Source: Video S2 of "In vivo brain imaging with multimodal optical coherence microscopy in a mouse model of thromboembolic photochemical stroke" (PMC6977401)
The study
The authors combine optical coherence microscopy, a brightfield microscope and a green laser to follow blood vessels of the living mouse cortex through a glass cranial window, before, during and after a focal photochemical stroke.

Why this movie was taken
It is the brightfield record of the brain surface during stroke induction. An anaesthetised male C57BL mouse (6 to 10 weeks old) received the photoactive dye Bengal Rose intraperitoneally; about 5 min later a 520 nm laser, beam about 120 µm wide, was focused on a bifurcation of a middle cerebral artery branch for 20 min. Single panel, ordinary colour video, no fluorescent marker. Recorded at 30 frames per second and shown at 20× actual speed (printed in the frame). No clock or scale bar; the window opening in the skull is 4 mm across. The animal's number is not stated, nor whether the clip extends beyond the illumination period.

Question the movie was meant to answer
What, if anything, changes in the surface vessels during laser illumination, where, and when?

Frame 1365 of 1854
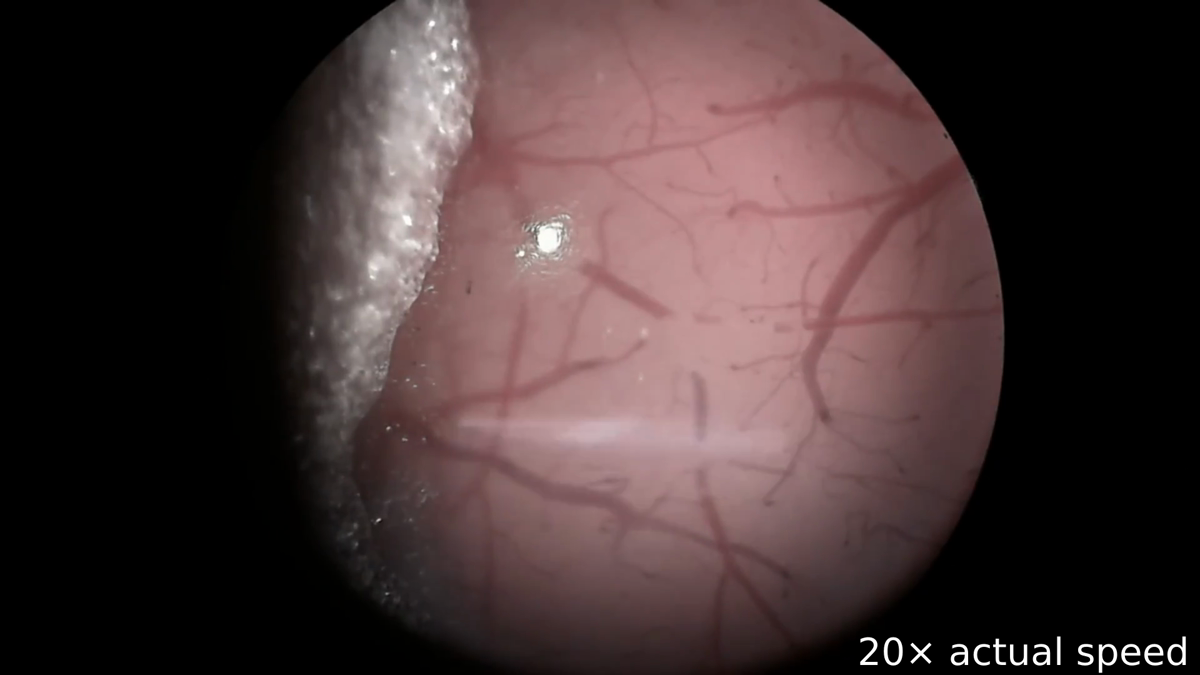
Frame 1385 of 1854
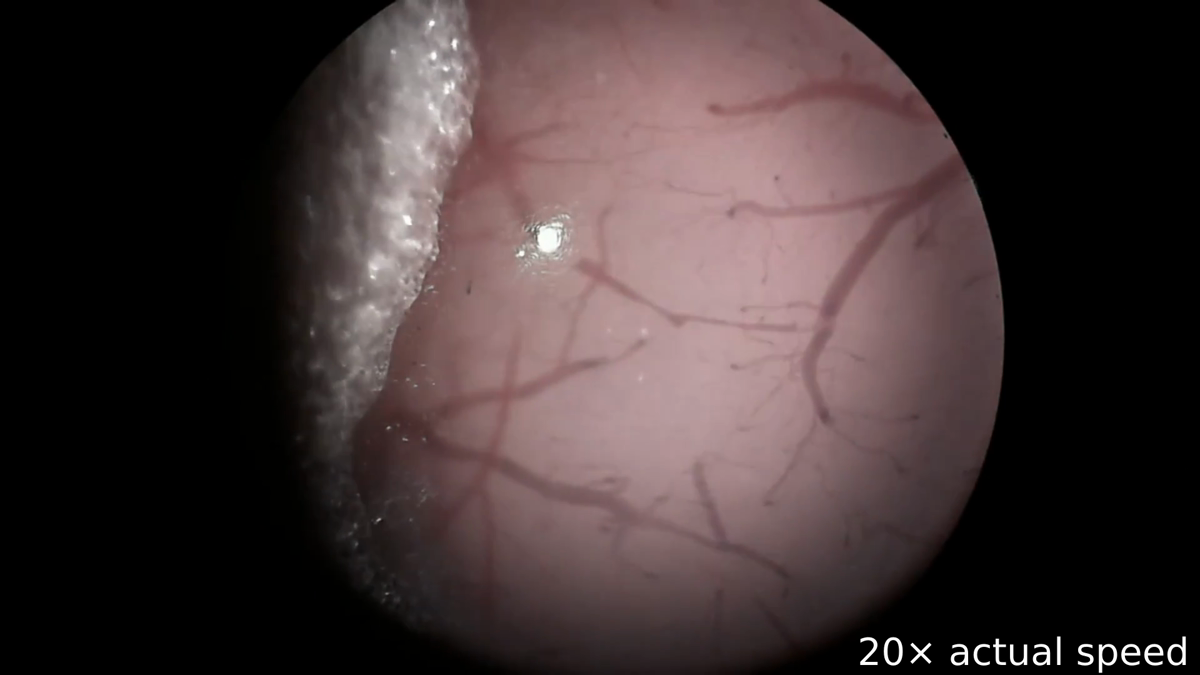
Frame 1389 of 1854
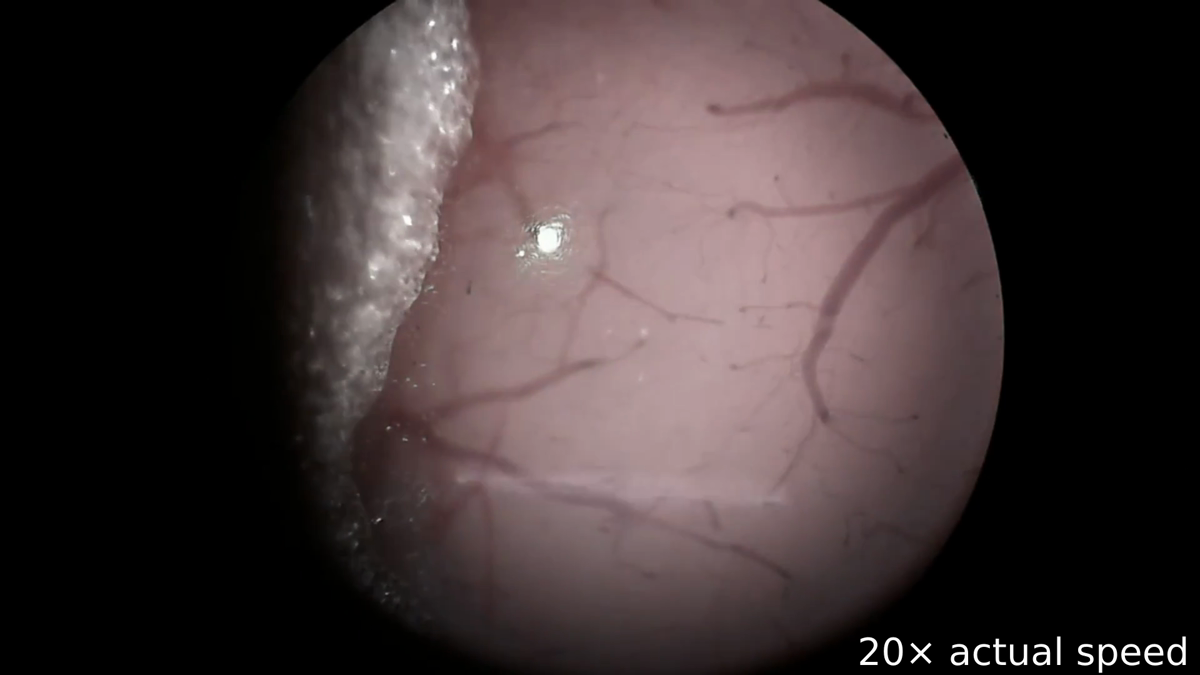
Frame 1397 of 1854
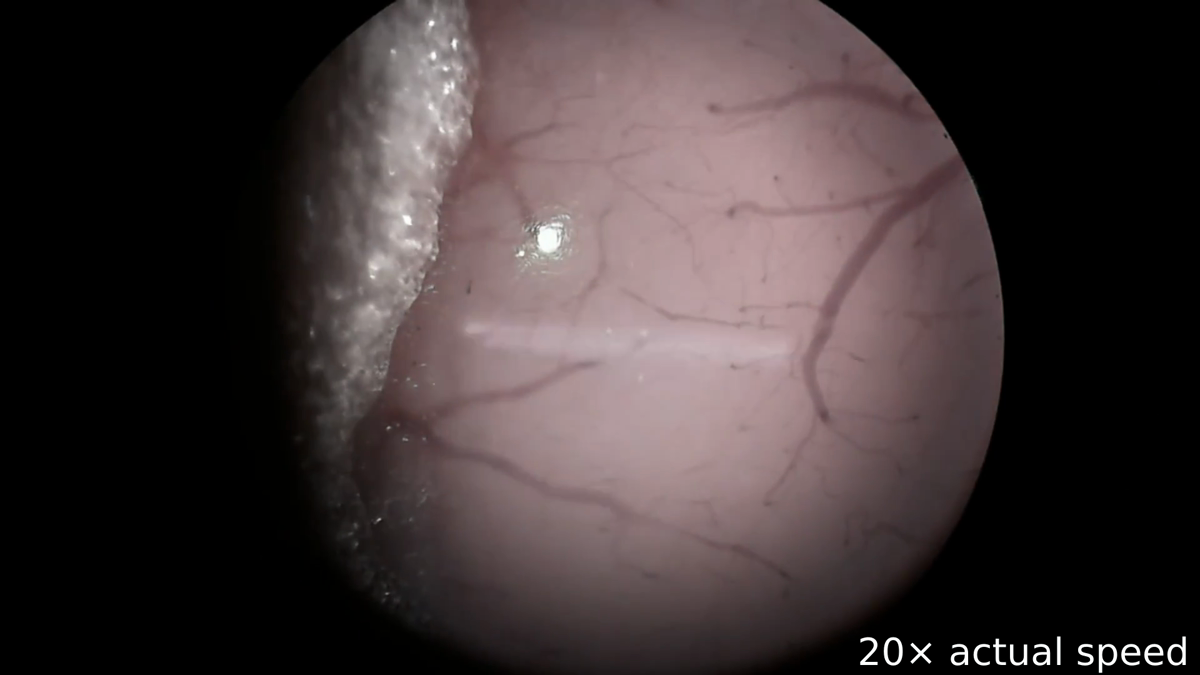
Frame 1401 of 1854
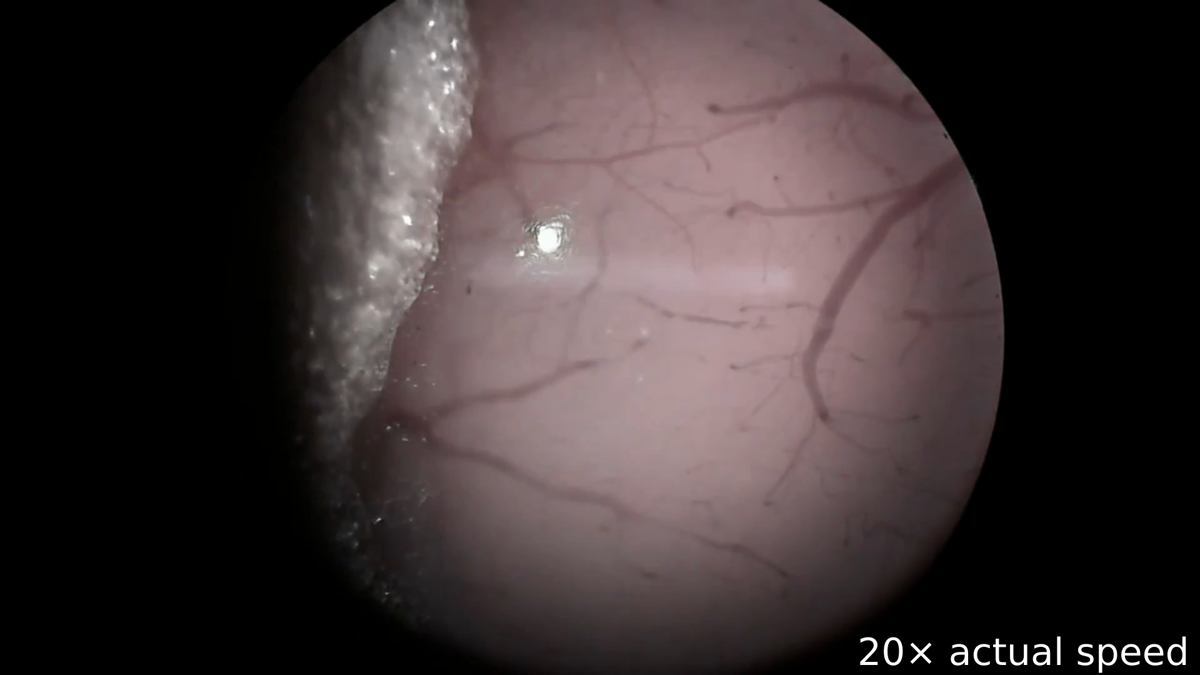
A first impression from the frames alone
First collapse starts far from the beam and sweeps toward it very fast. The lower cortex is already paler at 1376. By 1389 most presumed arteries are thin or empty across the window, including the artery above the lesion, while the large presumed veins stay filled. This comes about eight minutes after the irradiated trunk lost its column. The pallor moves toward the laser rather than away from it, so it does not look like growth of the clot. Inference: the underperfused territory may have depolarised nearly at once, with severe vasoconstriction, or arterial pressure may have dipped and emptied the weakest territory first. The crossing speed estimated in my notes (well over 10 mm/min) seems too fast for one spreading depolarisation, so several near-simultaneous origins are possible.

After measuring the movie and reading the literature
Pallor wave sweeps mouse cortex toward the clot
In one mouse, about 15 minutes into a laser-induced stroke, a wave of paleness that briefly emptied the surface arteries started about 1.5 mm from the laser and crossed the visible cortex in roughly ten seconds; a slower second wave followed about four minutes later, and both look like, but are not proven to be, spreading depolarisation, a known stroke phenomenon that the paper does not mention.

What cannot be tested comes first: no electrical, potassium or blood-pressure record goes with this movie, no brightfield control exists, and it shows one animal. What follows about depolarisation is inference.

A laser spot was used to clot one artery branch on a mouse brain. For fifteen minutes the cortex above the clot kept its colour. Then, within some 25 seconds, nearly every surface artery emptied and the whole window turned pale. The first reader saw this correctly.

The camera darkened itself as the brain whitened, so I measured green light relative to the skull and, separately, the green/red ratio; both give the same order. Pallor begins at the lower right, about 1.5 mm from the laser, and reaches the left side and upper left last. Arrival rises with distance from that start (Spearman 0.91) and falls with distance from the laser, so growth of the clot is a poor explanation. Arteries lose almost all contrast; presumed veins keep about two thirds or more.

Speed depends on what is timed. The leading foot moves at about 7-8.5 mm/min, the half-level at 10-13, the deepest part faster still, at the limit of the 2.7 s sampling. Reported speeds for spreading depolarisation are 2-9 mm/min. One wave is therefore not too fast at its foot, though the later steepening leaves room for conducted constriction or a pressure dip.

The stronger clue is the second of the two waves, 3.8 minutes later. It runs at about 5 mm/min, spares cortex that had stayed pale, and leaves the lower artery filled while the upper one closes from far end toward trunk. A fall in blood pressure should not do that. Against this, the right-hand branch empties in the opposite order in both waves, the artery recovers almost at once along its length, and pale tissue may be unable to show a second wave. Pressure-driven flow loss would be simultaneous across the field. I put spreading depolarisation with vasoconstriction at 80%.

The paper describes this movie only as clots forming and migrating. Its flow curve, apparently from another mouse, dips at about 13.5 minutes and rebounds; that may be a similar event but says nothing about direction. Inward-running depolarisations in photothrombosis are already published in rats.

The collapse is real and unreported in the source, and most likely of a known kind. Its practical value is a caution: in this animal, flow loss may not have been all clot, and an ordinary colour camera could show it.

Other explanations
1. Systemic pressure dip emptying the weakest territory first. As sole cause of both waves ~7%; as a contribution to the first collapse ~25%. For: the deep part of the first drop is nearly synchronous (80% level 15-29 mm/min), the upper artery recovers nearly synchronously, and pressure-driven flow loss with SD is published and simultaneous across the field. Against: ordered foot (upper cortex r2 0.91); prior pallor hardly predicts arrival (rho +0.02 to -0.32); in the second wave the lower artery stays filled and the right branch refills (1721) while the upper artery is closing (1722-1733). Pressure was not recorded.
2. New clot or embolus upstream with passive drainage. ~8%. For: clots shift around frames 1381-1473; passive drainage might empty fine far branches first, and the right branch does empty near-to-far. Against: the front crosses several arterial branches and the upper artery refills within ~10 s.
3. Camera exposure, colour or light change. <1%. Exposure does change, but the signal persists after skull normalisation and in the colour ratio, and arteries vanish while veins remain.
4. Several near-simultaneous origins in the first collapse (first reader's idea), a variant of the SD explanation: ~15%. Not required by the foot speed; not excluded, given the moderate fit.

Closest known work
Nearest opened: PMC7812510 (passages). Rat photothrombosis with electrical and optical recording; onset SDs start at the clot, delayed ones spread from the periphery inward in 12 of 16 experiments. Same: inward-running wave in photothrombosis. Differs: rat, delayed ones defined as >70 min, directly recorded. Left as new here: two inward pallor waves in one mouse with single-artery photothrombosis, already at ~15 and ~19 min, visible on a colour camera, without proof of depolarisation.
PMC9259535 (opened, passages): rat, global ischaemia; separates travelling spreading ischaemia from simultaneous, pressure-driven flow loss.
PMC5602748 (opened, passages): SD 2-9 mm/min; later SDs slower and more restricted.
PMC9012276 (opened, passages): mouse stroke and SD, ~2-5 mm/min; cites Shin 2006, 'Vasoconstrictive neurovascular coupling during focal ischemic depolarizations', closest by title, not read.
PMC6382883 (abstract opening only): artery-targeted photothrombosis in mice. PMC7375109 (recalled as mouse spreading ischaemia) unavailable.

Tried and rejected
Raw brightness rejected because of automatic exposure. Whole-file difference array exceeded memory; first mapping script had an argument error. Prior pallor as predictor of arrival: weak. One speed at one threshold rejected as misleading; five used. Vein near x=600, y=501 unreliable: the scan line gives false zeros. With every fourth frame only, the 80% speed and the first-wave artery order are at the sampling limit. Literature searches for the main mouse vasoconstriction papers did not return them.

